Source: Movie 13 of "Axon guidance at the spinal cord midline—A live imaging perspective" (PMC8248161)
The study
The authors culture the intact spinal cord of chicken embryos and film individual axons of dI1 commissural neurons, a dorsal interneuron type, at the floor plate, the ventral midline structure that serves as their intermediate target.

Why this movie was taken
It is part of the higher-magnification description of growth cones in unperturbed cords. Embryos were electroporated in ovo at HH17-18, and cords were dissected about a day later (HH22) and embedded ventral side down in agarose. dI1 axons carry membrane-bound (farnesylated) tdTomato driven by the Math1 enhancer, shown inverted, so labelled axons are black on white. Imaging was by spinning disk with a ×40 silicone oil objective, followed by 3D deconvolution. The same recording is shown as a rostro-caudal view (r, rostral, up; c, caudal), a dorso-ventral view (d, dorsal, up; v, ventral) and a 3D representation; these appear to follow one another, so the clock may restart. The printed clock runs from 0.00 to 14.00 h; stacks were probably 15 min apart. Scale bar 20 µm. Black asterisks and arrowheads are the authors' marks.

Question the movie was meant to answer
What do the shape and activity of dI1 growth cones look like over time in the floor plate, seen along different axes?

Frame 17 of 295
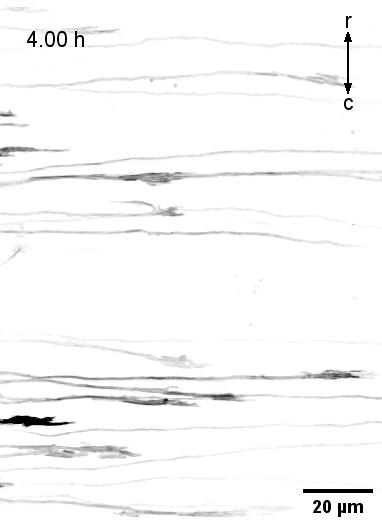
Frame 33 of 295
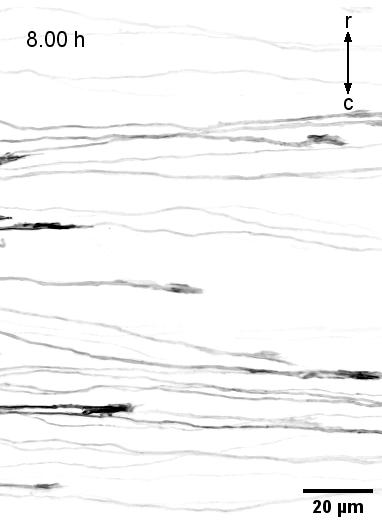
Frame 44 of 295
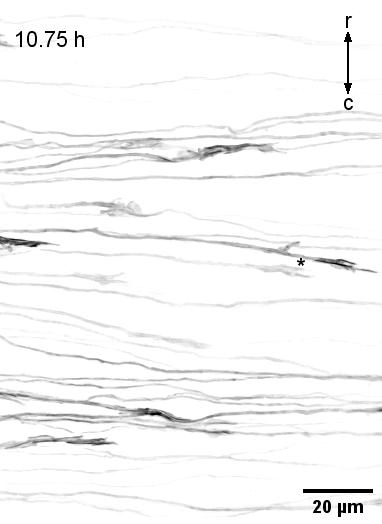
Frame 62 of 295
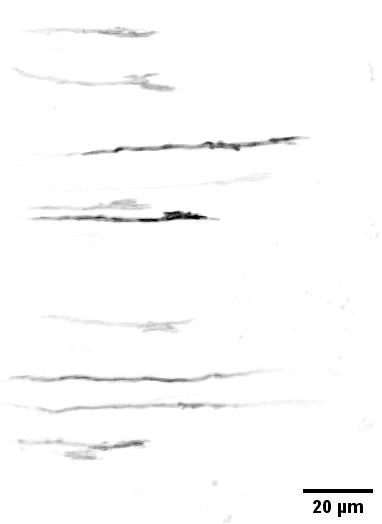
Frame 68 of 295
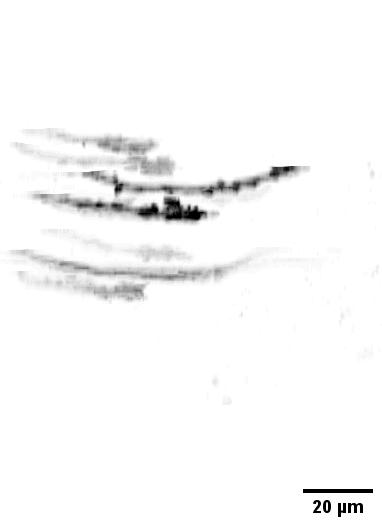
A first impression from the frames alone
A steep process stays for hours and may be a hairpin whose apex creeps toward the midline, not an ordinary descending axon. Seen: in the rostro-caudal view an oblique, splayed structure enters at 4.00 h. A small remnant stays at the same edge position through 4.50-9.00 h while other cones pass. By 9.75 h it looks like a sideways V, and at 12.50 and 13.50 h two limbs from the entry side meet at an apex roughly 8-9 µm into the field. Over the same hours the dorso-ventral view shows a smooth strand dropping nearly at right angles to the commissure. Its lower end shifts inward by several µm between 7.50 and 14.00 h and bears a short, backward-pointing foot at 12.00-13.00 h. The positions roughly match, so these may be one object. Inference: its inward shift of about 1 µm/h is far slower than growth-cone advance. It could be an axon that took a deep dorsal path and turned back, a loop of shaft being zippered or dragged onto the commissure, or a radial basal process with an endfoot labelled by leaky expression. The notes call it simply a descending shaft.

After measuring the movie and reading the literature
One bent axon at the midline's edge
One labelled nerve fibre at the edge of the field over the spinal cord's midline forms a hairpin with no branch going forward in view, and its bend moved inward in steps rather than steadily, but whether it never crossed and what moved it cannot be told from this cropped movie.

What could not be tested comes first. The fibre's cone leaves the cropped field after 5 h, so whether this axon ever crossed is unknown; its identity is unlabelled; and the cause of its movement is known only by timing in one axon.

What is seen is one bent axon among at least 18-21 other resolvable shafts. In the dorso-ventral view a thin fibre about 20 µm tall stands at the entry edge from 4.5 to 14 h, with gaps where it touches the border. It is the same object as the sideways V: positions agree at 14 h, and both usable rotations join them. At 8.5 h it is a C-shaped arc, and at 11.5 h a dorsal limb and a commissure-level limb meet at a tip, both running to the entry side. No forward shaft leaves the tip within view; a separate axon passes beneath. The first reader's hairpin therefore holds.

A growth cone came first: at the stack top at 4.0-4.25 h, halfway at 4.5 h, near commissure level at 4.75-5.0 h with filopodia about 9 µm toward the midline, then gone. Descent is inferred from 15-min stacks. A basal process is excluded in practice.

The bend does not creep at a steady 1 µm/h. It moves in two steps, at about 8.0-8.5 h and 11.25-12.5 h, with 2.75 h of rest between. In the second, the tip moves about 6 µm while nearby references move 0.3 and 1.4 µm, so it is local. Pulling by crossing axons is possible but the evidence is mixed: steps follow 2 of 3 rises in cone material, the strand was still at the 11.0 h peak, and the first peak was in a lane not touching it.

Steep descent is ordinary: several Movie 2 axons descend at entry and turn forward, one through a sharp kink, as Figures 9a and 13a,b draw. Non-crossing dI1 axons are also known, in the paper's Figures 3 and 6 and in fixed chick cord, though the paper sees them clearly only at about 12 h. Turning back has been filmed in chick floor plate, and shafts zipper in explants.

The likeliest account is an ipsilateral-type axon that sampled the edge and left (45%), with a looped crossing axon close behind (35%). No second example was found in the five other movies, of which three could show it. This is one case of known behaviours; only uncropped stacks can decide it.

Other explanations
(a) Crossing axon that looped beyond the edge and crossed later, 35%. For: Movie 2 has one sharply kinked entry axon that does cross; a cone enters beside the hook at 8.25 h. Against: that cone's shaft lies separately below the hook, but continuity beyond the edge is untestable. (b) Axon rising into the floor plate (reverse direction), 12%. For: 15-min gaps. Against: no shaft below the cone at 4.0-4.25 h; fingers lower at 4.5 h. (c) Y-merge of two axons, 6%. Against: continuous arc at 8.5 h; hook and return limb separable at 13.5-13.75 h. (d) Floor plate basal process, 2%. Against: growth cone first; Movie 17 and Figure 11f-h show a broad process with a bulky foot. (e) For the movement only: bulk drift as main cause of the second step, 10%, since local references move +1 and +5 px against +20; tissue deformation or active shaft movement remain open.

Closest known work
Nearest: PMC8248161 (opened): same culture, ipsilateral dI1 axons as a population; left as new is one axon's approach, probing and hairpin geometry. PMC7775108 (opened in passages): live chick floor plate, early turning in 11% of wild-type-receptor axons and 19% with mutant PlexinA1; over-expressed receptors, no hairpin described in what I read. PMC2704203 (opened in passages): chick dI1 neurons project ipsi- or contralaterally, mapped in fixed tissue. PMC5478281 (opened in passages): axon shafts zipper through tension and adhesion in olfactory explants; same kind of shaft movement, not spinal cord and not shown to be the cause here.

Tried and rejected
Whole-frame drift registration: the first version is swamped by advancing cones (+48 px in total), the second is only a bound. Local references were added. My earlier claim that the step coincides with cone passage is withdrawn: the step mostly follows the bright cone. The reading of the 8.25 h cone as this axon continuing forward was tested and not supported within the field. First-pass ascent of the early cone was set aside on finger positions. Strand tracking fails where bright cones or the edge intervene (frame 103).

